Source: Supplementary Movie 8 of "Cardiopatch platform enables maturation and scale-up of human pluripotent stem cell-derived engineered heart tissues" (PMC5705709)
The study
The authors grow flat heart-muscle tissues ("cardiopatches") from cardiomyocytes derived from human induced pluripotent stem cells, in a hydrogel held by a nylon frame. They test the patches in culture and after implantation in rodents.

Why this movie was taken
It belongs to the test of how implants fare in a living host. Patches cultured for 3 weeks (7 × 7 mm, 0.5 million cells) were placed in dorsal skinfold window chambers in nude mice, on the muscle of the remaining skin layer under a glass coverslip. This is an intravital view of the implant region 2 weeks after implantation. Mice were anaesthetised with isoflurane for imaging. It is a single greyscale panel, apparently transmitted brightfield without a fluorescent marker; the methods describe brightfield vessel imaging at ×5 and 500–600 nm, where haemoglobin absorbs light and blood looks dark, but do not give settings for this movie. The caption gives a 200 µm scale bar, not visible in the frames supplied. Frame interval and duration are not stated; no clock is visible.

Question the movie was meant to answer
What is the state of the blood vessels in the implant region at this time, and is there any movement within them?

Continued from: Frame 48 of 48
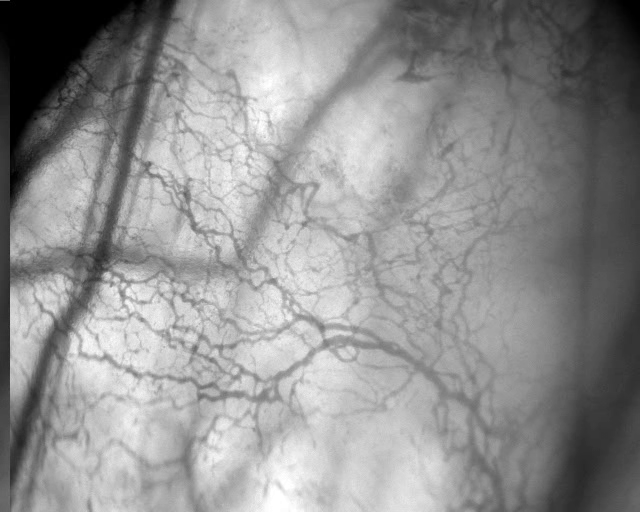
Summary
Two weeks after grafting, a dense and perfused vessel network occupies the implant region. Haemoglobin probably makes red cells dark, so the image reports filled lumens and hides walls, empty sprouts and cardiomyocytes. Fine, winding vessels form meshes and ladders, join medium branches and drain into a thicker curved trunk, probably a collecting venule. In other growing beds, such networks arise by sprouting, fusion or splitting, and flow then enlarges some channels and prunes others. Here that history is inferred; the blood must be the mouse's, and the endothelium probably is too.

From frame 1 to frame 48 (real time unknown), the network kept its layout and calibre while blood moved inside it. Pale, plasma-rich gaps and darker, red-cell-rich stretches travelled along the fine vessels, keeping one direction in each, and the tributaries on both sides of the trunk ran toward it. Speed varied several-fold: about a fifth of a vessel width per frame in the ring beside the trunk, half a width in the arcades, and about one width in the collecting branches. One blurred, branched track gradually darkened. Neither breathing nor graft beating visibly strained the tissue.

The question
The movie answers both parts. The implant region holds an extensive, branched, blood-filled network, evident in frame 1 and unchanged in layout at frame 48. There is movement within it: blood flows through many fine vessels throughout the recording. The clearest cases are a clump of red cells following a plasma gap in a hair-thin vessel beside the thick band (frames 22 to 31), the slow train around the ring (about frames 10 to 43), and the arcades among the ladders.

Direction is readable in many of the fine vessels and in the trunk's tributaries. It is weak or unreadable inside the widest channels and in the broad bands, probably deeper host vessels, whose changing grain does not travel. Velocity in real units cannot be given without a clock or scale. Vessel entry into the patch, oxygen delivery and cardiomyocyte survival are not shown here; a companion recording of calcium signals in such implants is the relevant evidence for living cardiomyocytes.

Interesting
1. A blurred Y-shaped track near the lower end of the twisted branch darkens gradually, one arm and the stem first, then the other arm and the part beyond the cross-band. A deeper vessel slowly gaining red cells is the likeliest cause; confidence is moderate for the change and low for the cause. In a tapering side vessel below the trunk, the tip of the blood column also creeps outward by about one vessel width. Labelled red cells with depth sectioning would show whether flow opens new paths within one recording.

2. Ladders and tight rings surround small tissue islands, and blood flows through them. They could come from intussusceptive splitting, from fused sprouts, or be on the way to merging into larger channels, as described in the chick membrane (PMC8669669). Confidence in any one is low. Daily imaging of the same site would show whether islands appear, grow or vanish.

3. Filled vessels are dense on one side of the cross-band and sparse opposite. This could mark the graft's edge or uneven demand for oxygen. The contrast is clear in this plane, but its cause is a guess. Perfused lectin with depth sectioning, human cardiomyocyte staining and a hypoxia probe would separate real sparsity from empty or out-of-focus vessels.

